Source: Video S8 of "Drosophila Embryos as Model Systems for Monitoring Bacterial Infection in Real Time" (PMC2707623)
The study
The authors inject bacteria, or a purified bacterial toxin, into living Drosophila embryos and film the hemocytes (macrophage-like cells) by confocal microscopy. Mcf1 is a protein toxin of the insect pathogen Photorhabdus.

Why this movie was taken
It tests Mcf1 on hemocytes with disrupted endocytosis. The hemocytes express shibire-ts1, a temperature-sensitive form of dynamin (a protein needed for endocytosis), and GFP, both under the hemocyte drivers srpGAL4 and crqGAL4. Embryos were kept at 32 °C for 2 h, then at room temperature for 1.5 h, and injected with purified Mcf1 (0.2 µg/µl in the matching figure). Single panel; green is GFP in hemocytes. The general methods give four optical slices every 120 s with a 63× objective; the caption gives a duration of 40 min for the 20 frames. The time between injection and the first frame is not stated. No clock or scale bar is visible in the first and last frames.

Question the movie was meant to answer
How do the shape, protrusions and position of hemocytes with disrupted endocytosis behave over time after Mcf1 injection?

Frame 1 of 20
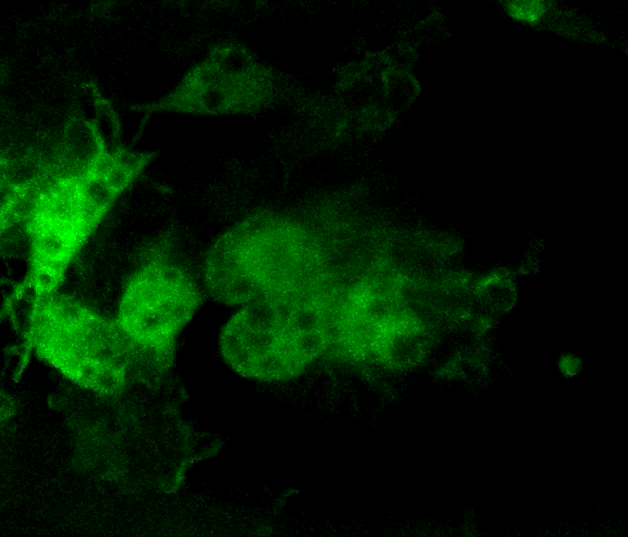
These GFP-expressing cells are hemocytes, the embryo's macrophages, which normally crawl on actin-driven lamellipodia and filopodia and engulf dying cells and microbes. Earlier work reports that Mcf1 rapidly freezes hemocytes with normal endocytosis, an effect involving the actin cytoskeleton and the GTPase Rac. Here shibire-ts1 dynamin should hinder the pinching-off of endocytic vesicles, so the experiment asks whether toxin that cannot enter normally still stops the cells. The shibire block is reversible, and 1.5 h at room temperature may have partly restored uptake before injection.

At this first time point the hemocytes are intact and still hold GFP in their cytoplasm. The brightest cell is elongated and carries branching, thin processes at both ends; a neighbour above it tapers into a fine tail, and faint, thin sheets with ragged edges spread from other cells, probably lamellae. Two cells in the central cluster are smoothly rounded on their exposed side, so shapes are already mixed. Round, GFP-free compartments in many cells are probably phagosomes holding earlier meals such as apoptotic corpses, though some could be nuclei or swollen vacuoles. The protrusions show that the cells have extended recently or kept their extensions; only later frames can tell whether they are still moving.

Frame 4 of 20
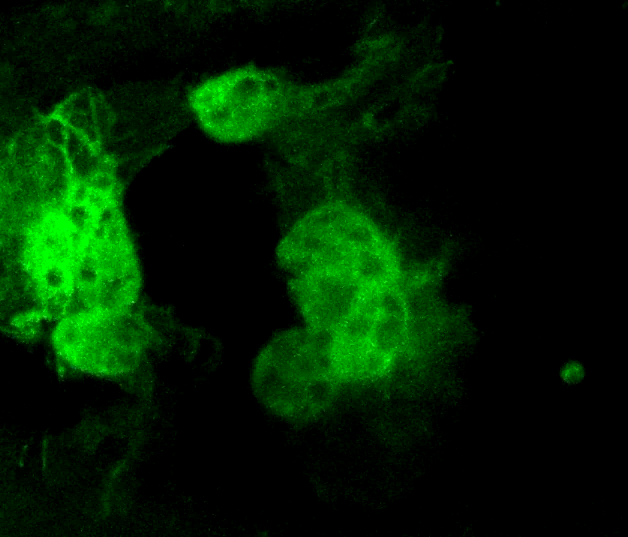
The hemocytes are still crawling and remodelling their edges, so within these roughly six minutes the toxin has not frozen them. The cell between the elongated bright hemocyte and the central cluster moves toward the bright one, stretches along its flank and ends pressed against it. The cluster shifts the opposite way and its cells rearrange, opening a gap. The small round GFP body nearby barely moves, so stage drift cannot explain these displacements.

Protrusions turn over too. The upper cell withdraws its tapered tail and rounds up on that side, while the thin sheet on its far side becomes streaked with fibres. The bright cell's branched processes regroup into an arching mesh. Such turnover needs ongoing actin assembly, probably Rac-driven, with actomyosin pulling in trailing ends. This fits impaired endocytosis keeping Mcf1 from its targets, but a delayed effect remains possible, since the time since injection is unknown.

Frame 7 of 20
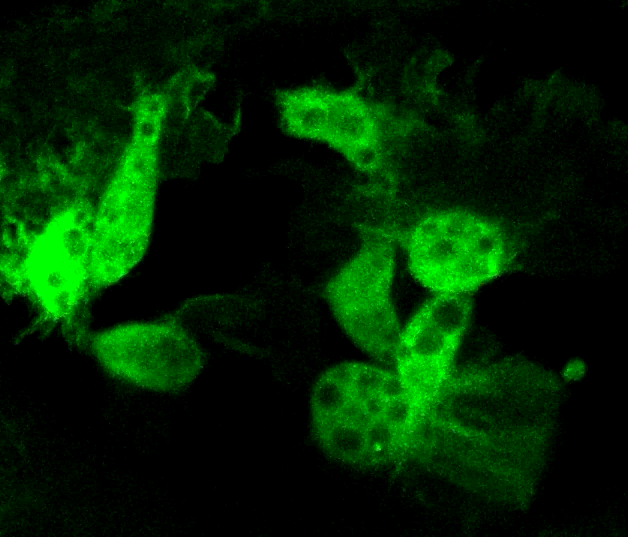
The hemocytes remain fully motile over these roughly six minutes, and their migration is now breaking up the group. The compact central cluster loosens into distinct cells, with the gaps opening mostly in the last step. Contact repulsion, described in other embryonic hemocytes (PMC4398973), could drive this, though independent crawling would also do it. The upper cell first stretches, then brings its rear forward toward its own lamella, the usual crawling order: protrude, adhere, contract. The cell that had pressed against the bright hemocyte stays attached and elongates along it, while the cell beneath moves away, sending long, thin processes into the open space and reshaping them between frames.

Beside the cluster, a faint sheet becomes a broad, ribbed fan whose edge reaches the small round GFP body by the last frame; no engulfment is visible. A second broad, thin sheet appears beyond the round, vacuolated hemocyte in that same step. The fan's ribs are probably cytoskeletal bundles, suggesting Rac-dependent protrusion still works. The dark compartments look clearer, but a focus change could explain that, so they are not evidence of toxin-induced swelling. Continued motility weakens the idea of a delayed freeze.

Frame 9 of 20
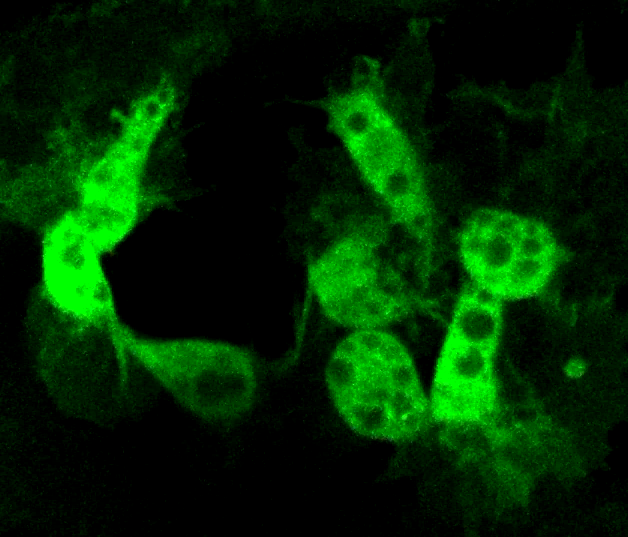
The hemocytes are still crawling about 16 minutes into the movie, and they can now be seen changing the direction in which they protrude. Over these four minutes the brightest cell loses its ragged mesh on one side, smooths there, and spreads a thin, rounded sheet from its opposite end, mostly in the last step. Such a switch probably means that Rac and actin assembly shut down at one edge and start at another, which a toxin-frozen cell should not manage. The cell beneath it advances toward the central group, drawing out a tapered tail that still reaches the bright cell, as expected if rear adhesions release late.

The ribbed fan does not stop at the small GFP body: it spreads past one side of it, and by the last frame its ribs are gone and continuous thin sheets, from the fan and probably the round, vacuolated hemocyte, surround the body. It stays in place without a visible cup, so the sheets probably pass above or below it rather than engulf it. The upper cell briefly meets that round hemocyte, which then moves off. This fits contact repulsion, yet the same cell stays joined to its columnar neighbour as both shift, so contact does not always separate cells. Their GFP-free compartments show no clear swelling.

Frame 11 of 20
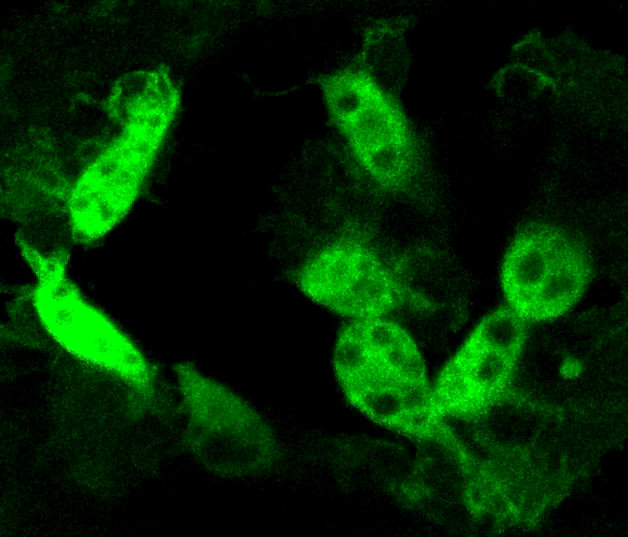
The hemocytes are still migrating about 20 minutes in, and contacts that held at the last time point now let go. The brightest cell pulls off the vacuole-filled neighbour above it, mostly in the first step, and its body moves toward the thin sheet it spread earlier. Its rear draws into a strand, then a short fork, as if the last adhesions are being pulled in. The cell ahead of it loses its tapered tail and moves off with a blunt end, supporting the late rear release proposed earlier. Both separations fit contact repulsion. Yet the columnar cell, while tilting, keeps touching the departing round hemocyte and the oval one.

The vacuole-filled neighbour raises a curved ruffle around a GFP-free space at its far end. This could be a phagocytic cup or macropinocytic fold, but closure is not seen. Such ruffling probably needs working Rac and actin, so there is still no sign of a freeze. The round cell shows fewer compartments, probably through a focus change.

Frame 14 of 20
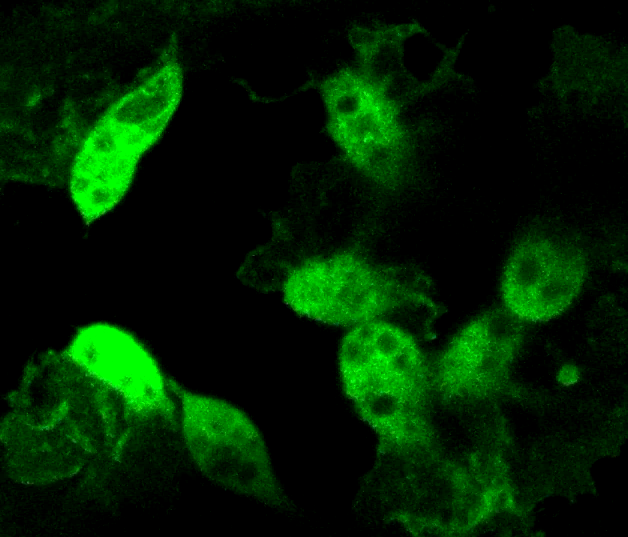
The hemocytes keep migrating and remodelling through about 26 minutes, and one appears to complete a large uptake event. In the vacuole-filled cell, the curved ruffle lengthens into a loop, and by the last two frames a continuous GFP-rich rim surrounds an elongated, GFP-poor space. It is probably a macropinosome or phagosome. Its interior keeps some signal, as the cell's smaller compartments do, so cytoplasm probably lies above or below it, and an opening there could be missed. If sealed, it shows that bulk uptake can proceed; macropinocytosis often needs little dynamin, or dynamin may have partly recovered.

The brightest cell finishes letting go of its rear: the fork thins to a single retraction fibre, then the rear rounds up smoothly. Meanwhile it spreads a broad, folded lamella on its far side, consistent with renewed Rac-driven protrusion. The cell ahead of it sends a long process to the central group's lamella, then withdraws it. The central cell joined to the oval one pushes thin processes into open space and then fills them in as a small sheet, while the oval cell itself stays smooth and nearly still. None of these cells looks frozen.

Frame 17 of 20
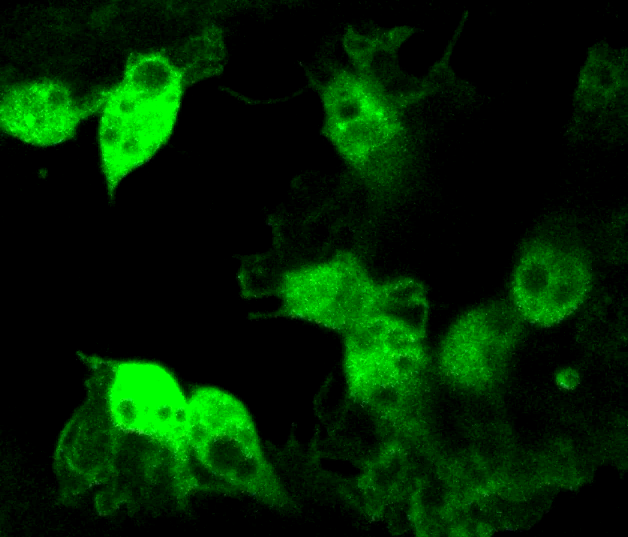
The hemocytes are still crawling, making new contacts and reorganising their edges at about 32 minutes, which argues further against a Mcf1 freeze. The brightest cell does not follow the broad lamella it had spread. It folds that sheet into a narrower, ruffled fringe while its body keeps travelling away from its former neighbour and presses against the cell ahead, so its largest lamella does not set its course, and contact here is at least tolerated. Its rounded rear also sends out a new branched spike, then bends it over.

Another hemocyte crawls in and touches the vacuole-filled cell through a sheet that narrows to a bridge. The vacuole-filled cell shifts away and opens a small fan on its far side, which could be repolarization by contact repulsion. Its elongated GFP-poor space rounds up, from about two and a half times as long as wide to nearly circular. This supports a sealed macropinosome or phagosome, since a closed compartment tends to relax toward a sphere, though a hidden opening remains possible.

The central group's lamella extends and grows spikes toward the bright pair, probably through continuing actin assembly.

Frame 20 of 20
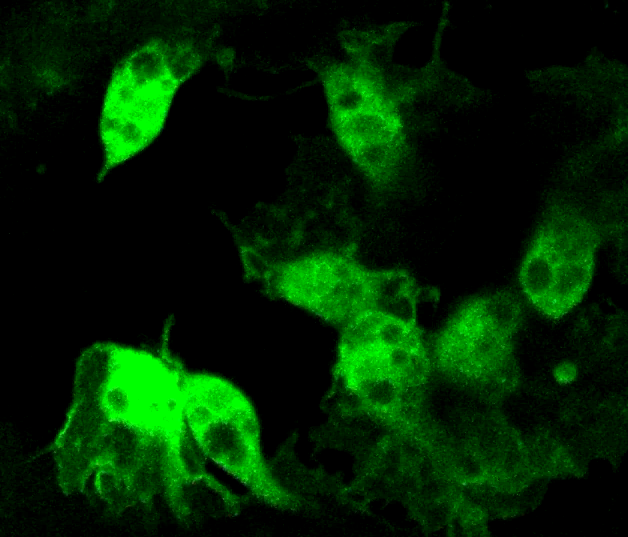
The hemocytes are still remodelling at the end, about 38 minutes in, so the toxin freeze expected with normal uptake does not appear during this movie. Most cell bodies move little here, but their edges keep turning over. The brightest cell sends a long point from its lamella, pulls it back as the sheet broadens, then raises a new spike by the last frame. A central cell reshapes its square-edged fan into a pointed process. Such turnover probably needs working actin and Rac.

The visiting hemocyte breaks its bridge to the vacuole-filled cell in the first step, then fades while that cell stays bright, so it has probably crawled out of the optical slice. The bright pair stays in contact, so separation is again not automatic.

The vacuole-filled cell keeps its large rounded compartment without obvious swelling. The result fits Mcf1 needing endocytosis to act, but without a matched control here, and with dynamin possibly recovering, this movie alone cannot prove it.

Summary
Embryonic hemocytes move by extending actin-driven lamellae and filopodia, gripping with adhesions and pulling up the rear. Mcf1 is reported to freeze hemocytes with normal endocytosis, probably after being taken up; structural work also places its entry through endosomes (PMC10716152). Here shibire-ts1 should impair the dynamin step of uptake.

The hemocytes stay active throughout the movie. From 0 to 12 min the central cluster loosens into separate cells. One cell joins the brightest hemocyte and stretches along it, while a different cell beneath moves away. A broad, ribbed lamella spreads, and by 16 min thin sheets surround the small GFP body. Between 12 and 16 min the brightest cell switches the side on which it protrudes; by 26 min it has left its vacuole-filled neighbour and retracted its rear. That neighbour raises a ruffle that, by 26 min, appears as a rim around a large GFP-poor space.

From about 20 min most central cell bodies move little, but their edges keep changing to 38 min. The brightest cell keeps its course, despite a large lamella on another side, and presses against the cell ahead. Contacts therefore end in separation, tolerance or renewed meeting. No general rounding or loss of cytoplasmic GFP appears.

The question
Hemocytes expressing shibire-ts1 keep changing shape, replace protrusions and shift position after Mcf1 injection. Displacement is clearest between frames 1 and 7; front-rear switching and release between frames 7 and 14; and new lamellae, spikes and contact between frames 14 and 20. Body movement declines in the second half, so the strongest late evidence is edge turnover: about a quarter of the cell-covered area still changes between frames then, and 30% in the typical step overall. The same measure gives about 6% in the study's Mcf1 movie of hemocytes with normal endocytosis (Video S4) and 25% in its BSA movie (Video S5). Those embryos carry a different reporter, so the comparison is only rough.

The movie answers the descriptive question clearly for these few cells, but answers only partly whether blocked endocytosis protects them. It has no matched heat-treated, toxin-injected control, no measure of toxin entry or dynamin block, and no stated time since injection. The dynamin block reverses on cooling, although overexpressed shibire-ts1 can still have effects at 25 °C (PMC2668759). A slow or partial toxin effect remains possible.

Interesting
First, the vacuole-filled cell forms a large GFP-poor compartment (ruffle in frame 11, rim in frame 14, rounded space from frame 16). This could be dynamin-independent macropinocytosis, or phagocytosis after dynamin recovery. I am moderately sure it is uptake, less sure it sealed. Fluid-phase dextran, a membrane marker and full z-stacks, at 32 °C and room temperature, would test this.

Second, the central cell bodies nearly stop after about 20 min while their lamellae keep remodelling. The oval cell shifts about a quarter of its width per frame before 12 min and roughly a twentieth after 20 min. Protrusion may be uncoupled from translocation by strong adhesion, crowding or a mild toxin effect. The slowing is fairly clear, its cause uncertain. Tracking many cells with and without Mcf1, alongside myosin and adhesion reporters, would separate these.

Third, the small round GFP body stays nearly in place and keeps its size for 38 min, although a lamella touches it by 12 min and thin sheets surround it by 16 min. It may be a hemocyte fragment without "eat-me" signals, above or below the sheets, or ignored because uptake is impaired. My confidence in any explanation is low. Annexin V labelling and z-stacks in wild-type and shibire-ts1 hemocytes would help.

